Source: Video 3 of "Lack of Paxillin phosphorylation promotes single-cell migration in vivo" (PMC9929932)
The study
The authors compare focal adhesions, the structures that link a cell to the extracellular matrix, in single cells migrating in living zebrafish larvae and in the same kind of cells in culture dishes. They use ZMEL cells, a zebrafish melanoma line, and follow Paxillin, a core focal adhesion protein.

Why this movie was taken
It is the culture-dish example of a FRAP (fluorescence recovery after photobleaching) experiment, used to measure exchange of Paxillin between an adhesion and the cytosol. The ZMEL cell expresses zebrafish Paxillin tagged with EGFP, shown in greyscale; brighter means more Paxillin-EGFP. A red circle marks the single Paxillin-positive punctum targeted with a 405 nm laser. Bleached regions were about 2 × 2 µm; the methods describe three frames before bleaching. One panel, a single confocal plane, imaged every 2 s for 5 min at 28.5 °C. Scale bar 10 µm. No clock is printed, and some frames in the file are repeats.

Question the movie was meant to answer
What happens to the Paxillin-EGFP signal at the targeted punctum over time after bleaching, and on what timescale?

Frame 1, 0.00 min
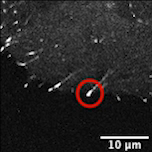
The ZMEL melanoma cell grips its substrate through focal adhesions, where integrins bind matrix outside and, through talin, vinculin and other plaque proteins, couple to actin bundles inside. Paxillin is a scaffold in that plaque. In other cultured cells part of it exchanges within seconds to about a minute while the adhesion persists, and another part, about 40% in one study of two cell types, stays bound for over half an hour (PMC6639384).

Here Paxillin-EGFP is concentrated in compact, elongated plaques, mostly near the cell margin, above a dim, diffuse signal across the cell body that is probably largely the cytosolic pool available for exchange. Several plaques, including the targeted one, continue inward as a faint straight streak, probably Paxillin along an attached actin bundle or a trailing part of the adhesion; actin is not labelled, so this stays a guess. Their alignment suggests plaques under contractile tension.

The targeted plaque, about 2 µm long at the cell edge, is still as bright as its strongest neighbours, so it appears unbleached. Both reach the top of the display range, so their true starting levels could be higher. The laser will destroy EGFP fluorescence there, ideally leaving the Paxillin and the adhesion in place. Any returning signal would then mainly report unbleached molecules replacing bleached ones, with the unbleached neighbours serving as controls for adhesion turnover and imaging fade.

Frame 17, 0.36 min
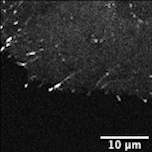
The laser has destroyed most of the Paxillin-EGFP fluorescence in the targeted adhesion, and molecular exchange has hardly begun. One unbleached image is held until just before this moment, so this is the first view after bleaching, and later recovery can be counted from here. The bright plaque is reduced to a faint patch at the same place on the cell edge, with more than four fifths of its visible signal gone, while the strong paired adhesion about 7 µm away keeps its brightness and position. This local loss fits bleaching rather than general fading or widespread adhesion disassembly, and the margin has not visibly retracted.

The faint patch could be Paxillin-EGFP that escaped bleaching or the first unbleached molecules binding from the cytosol; this frame alone cannot separate them. It probably marks a plaque that still holds dark Paxillin.

The streak behind the plaque has dimmed too, out to about 4 µm inward, so bleaching probably reached beyond the plaque itself. The punctum nearly 6 µm inward keeps its earlier brightness; it now stands out because the streak around it is darker, not because Paxillin has gathered there.

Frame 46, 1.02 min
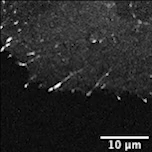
The targeted adhesion is refilling with fluorescent Paxillin: unbleached Paxillin-EGFP from the cytosol is probably binding as bleached molecules leave. The plaque at the cell edge goes from barely visible to a distinct, compact patch within about 40 s. More of the gain comes in the first 20 s than in the next 20 s. It remains much dimmer than before bleaching and than the steady paired adhesion nearby, so recovery is still partial.

The signal returns at the same position, supporting a surviving plaque whose binding sites stayed in place rather than a newly built adhesion. Cytosolic Paxillin diffuses at about 4 µm²/s in other cells (PMC2627934) and should cross 2 µm in about a second or less, so this slower return suggests that binding and unbinding set the pace. Refilling is uneven: a segment of the inner streak nearly 3 µm behind the plaque also brightens, while the stretch between them, bright before bleaching, stays dark. Other large adhesions hold their signal, so general brightening does not explain the recovery.

Beside the paired adhesion, the cell also pushes a thin lobe about 2 µm beyond its margin at roughly 0.55–0.75 min and withdraws it within seconds, leaving no new Paxillin plaque. The lobe probably failed to grip, although lifting out of the single plane could also end its visibility.

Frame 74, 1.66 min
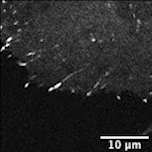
The targeted adhesion finishes most of its refilling with fluorescent Paxillin. The plaque at the cell edge brightens more slowly than before and levels off at about 1.4–1.5 min, roughly 65 s after bleaching. The early rise fits a half-time of about 20–25 s. This slowing fits exchange approaching balance, as unbleached molecules fill most of the fast-exchanging sites. On the display scale the plaque has regained only about 40% of what it lost; the shortfall could be Paxillin held more tightly, bleached molecules still in place, or a plaque that now binds less Paxillin.

The streak behind the plaque takes on a lasting pattern. A dark gap still separates the plaque from a short segment nearly 3 µm inward, and that segment keeps slowly gaining Paxillin. The punctum farther inward changes little. The streak is therefore refilling in one place rather than breaking up. The paired adhesion keeps its brightness, which argues against general fading, and the cell margin near the target barely moves.

From about 1.3 min a second Paxillin-EGFP-containing edge, probably a neighbouring cell or process, enters the far corner of the field without touching this cell.

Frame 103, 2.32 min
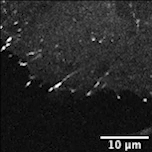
The targeted adhesion has probably reached near-balance between Paxillin arriving and leaving. The plaque at the cell edge holds its position, and its signal stays level for about 40 s, with differences no larger than flicker between frames. Most of the visible recovery therefore fell within about the first 65 s after bleaching. The plaque is still dimmer than the steady paired adhesion, so a slow-exchanging fraction or a plaque with fewer binding sites both remain possible.

The streak segment behind it has not levelled off. It gains about a fifth in signal and now rivals the plaque, while the gap between them stays dark and the inner punctum is steady. Slower refilling could produce this, but so could growth of a second Paxillin-rich site on the same streak.

Elsewhere, a small adhesion on the cell's other flank, beyond the paired one, moves inward by about half a micrometre, mostly in the second half of the interval. Actomyosin pull on a weakening matrix grip is a likely cause. The targeted and paired plaques do not slide, so this movement is local. The small adhesion on the far side of the target dims by roughly a sixth while holding almost still, so Paxillin is probably starting to leave it.

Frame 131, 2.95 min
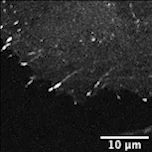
The cell pushes out a small protrusion between the paired and targeted adhesions, then gathers Paxillin at its tip. A faint Paxillin-EGFP edge appears beyond the old margin early in the interval and reaches about 2 µm out within roughly 20 s, probably driven by actin polymerisation. A punctum becomes distinct at the tip by about 2.7 min and then holds its position and, within flicker, its brightness. That order fits a nascent adhesion forming on newly covered substrate, though whether it will mature is unknown. The older punctum at the protrusion's base dims slightly.

The targeted plaque keeps its place and its brightness, still below the paired adhesion, which supports the plateau in exchange. The segment behind it also holds steady and is now about as bright as the plaque, with the dark gap between them intact.

The flank adhesion moves inward by another 0.4 µm and becomes more drawn out, its inner end approaching a faint Paxillin patch that has stayed in place behind it. The small adhesion on the far side of the target keeps losing Paxillin. Assembly, steady exchange and loss therefore occur side by side, pointing to local control of each adhesion.

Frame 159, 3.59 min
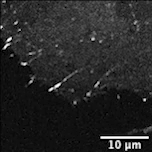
The targeted adhesion remains at its plateau: over another 40 s or so, its Paxillin-EGFP stays anchored and shows no sustained gain beyond flicker, while remaining below the paired adhesion. Continued recovery of a slow fraction in the plaque is therefore too small to see here, which still does not distinguish tightly held Paxillin from a plaque with fewer binding sites. The segment behind it brightens slightly further, so the two parts of the same structure are no longer changing together.

The cell holds its new protrusion without extending it further. The tip punctum stays in place and gains about half again in signal, supporting a nascent adhesion that has recruited Paxillin and probably helps anchor the protrusion. It has not elongated along the direction of pull, so maturation remains unproven.

The flank adhesion shifts inward by another 0.4 µm and begins to merge with the inner patch, while its outer end fades. This fits sliding, but Paxillin loss at the outer end with gain at the inner end would look the same. Across the target, the small far-side adhesion has fallen to about half its early signal. Most other plaques stay put, so remodelling remains local.

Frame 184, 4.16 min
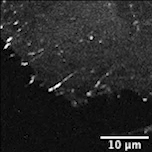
The nascent adhesion at the protrusion's tip fluctuates instead of maturing. Its compact punctum dims by roughly a third and spreads within about the first 10 s, stays diffuse, then regains part of its signal by the end, while the protrusion remains in place. Many nascent adhesions in other cultured cells disassemble when they do not engage enough actin and tension, but the partial return argues against simple disassembly here. Movement of the thin edge through the single confocal plane could also blur the signal.

The margin around the targeted plaque becomes busier. Faint Paxillin spots appear along the front between the tip and the plaque and in a small cluster just beyond the plaque, probably a ruffling edge or clustered short-lived contacts. They add light around the plaque, so a slight brightening of its surroundings need not mean renewed recovery; the plaque itself stays anchored near its plateau and dimmer than the steady paired adhesion.

The flank adhesion has almost stopped moving and becomes a shorter, brighter plaque where the inner patch lay. Its grip is therefore remodelling rather than simply dissolving. The far-side adhesion remains weak, so loss and gain of Paxillin still differ between neighbouring sites.

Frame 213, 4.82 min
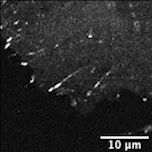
The cell starts a second push at its margin while the targeted adhesion stays in place. A faint Paxillin-EGFP sheet advances about 2 µm in roughly the last 10 s, next to the earlier protrusion and on the side of the targeted plaque. This is probably fresh actin-driven extension, though a thin edge dropping into the focal plane could also reveal it. The earlier tip punctum has meanwhile regained Paxillin and is brighter than at any earlier time, so this contact persists and is being restocked. A smaller punctum also becomes compact between it and the targeted plaque, while the faint cluster beyond the plaque dims.

The paired adhesion stays put and keeps its brightness. Its streak looks longer in some frames and shorter in others, which is within flicker for so faint a signal.

The targeted plaque flickers and ends softer, with no further lasting recovery. The segment nearly 3 µm behind it keeps brightening and now outshines it, with the gap still dark. Refilling of the plaque therefore stopped early while Paxillin kept accumulating farther along the same streak. That favours a growing second site over exchange alone, but actin and other plaque proteins would be needed to tell.

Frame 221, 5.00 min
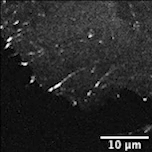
The cell does not consolidate its second push. The faint Paxillin-EGFP sheet keeps its reach for about 4 s, then dims and its visible edge falls back by roughly 1 µm, with no new adhesion appearing at its front. A lamella that fails to grip is probably being withdrawn or lifting off, although its leaving the single focal plane would look similar. The tip punctum of the earlier protrusion stays in place and ends compact, so that adhesion site persists without having elongated.

The targeted plaque stays anchored and is compact again at the end, so its recent softness was flicker rather than Paxillin loss. It remains dimmer than the paired adhesion, whose plaque and streak are essentially unchanged, and also dimmer than the segment behind it. The movie therefore ends with partial recovery of the plaque: a rise over about the first minute after bleaching, then a plateau lasting several minutes at no more than about half of the lost signal. Exchange of a fraction of the Paxillin within a longer-lived adhesion explains this best. The rest may be tightly bound, or part of the plaque may have been lost or replaced by the inner segment. Because the starting signal was clipped by the display, the true recovered fraction could be lower.

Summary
The melanoma cell holds its substrate through focal adhesions whose Paxillin exchanges with a cytosolic pool while the plaque persists. At 0.00 min the targeted plaque matches its brightest neighbours. At 0.36 min, the first view after bleaching, most of its Paxillin-EGFP signal is gone, while the paired adhesion about 7 µm away is unchanged. By 1.02 min the plaque has partly refilled at the same site, probably as unbleached Paxillin replaced bleached molecules. It levels off at about 1.4–1.5 min and stays near that level to 5.00 min, below the paired adhesion. A streak segment nearly 3 µm behind it keeps brightening throughout and finally outshines it.

The cell meanwhile remodels other contacts separately. A brief lobe forms and withdraws at about 0.55–0.75 min. A small protrusion forms from about 2.3 min and carries a Paxillin punctum at its tip, which dims at about 3.7 min, recovers and remains at 5.00 min. A second push near 4.7 min is not consolidated. A flank adhesion shifts inward onto an existing Paxillin patch, and a small adhesion on the far side of the target loses about half its signal. Actin, tension and integrins were not imaged, so their roles here are inferred.

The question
Paxillin-EGFP at the targeted punctum falls sharply after bleaching, then partly returns in place. The bleaching falls just before 0.36 min, after a held image, so recovery can be timed from there. The return has a half-time of roughly 20–25 s and is nearly complete by about 65 s; the plateau then lasts several minutes. On the display scale about 40% of the lost signal returns, and since the starting signal is clipped the true fraction may be lower. The steady paired adhesion argues against general fading or brightening as the cause.

The movie answers the timescale for this one adhesion, but the recovered fraction is only approximate. In other cultured cells about 40% of adhesion Paxillin stays bound for over half an hour (PMC6639384), while another study finds only about 20% immobile for several minutes (PMC2627934), so a stable fraction is plausible here but loss of binding sites is not excluded. One adhesion cannot show how culture compares with the larva. In the companion larval clip the bleached punctum regains about its starting brightness by the end, but it moves and changes, so turnover of the structure itself is mixed with exchange.

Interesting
1. The targeted adhesion refills unevenly. The stretch just behind the plaque, bright before bleaching, stays dark to the end, while the segment nearly 3 µm inward gains signal continuously and more than doubles. It could be a second plaque growing on the same actin bundle, or slow exchange in that segment. Confident of the trend, unsure of the cause. Test: image actin and vinculin with and without bleaching.

2. The flank adhesion moves inward by about 1.8 µm, mostly between 1.7 and 3.6 min, and ends where a faint Paxillin patch already lay. A punctum under the cell body moves about 1.5 µm away from this margin, while the targeted and paired plaques stay put. Grip may differ between adhesions. Confident of the displacement; sliding and treadmilling are not separated. Test: traction-force microscopy, myosin inhibition and photoconvertible Paxillin.

3. The protrusion's tip punctum lasts more than two minutes without elongating, dimming and then regaining Paxillin, whereas two other pushes of the margin that leave no Paxillin punctum at their front fall back within seconds. Paxillin recruitment may decide which protrusions hold. Low to moderate confidence, since focus could change its appearance and only three pushes are seen. Test: TIRF imaging with integrin and actin markers, and FRAP at the tip.

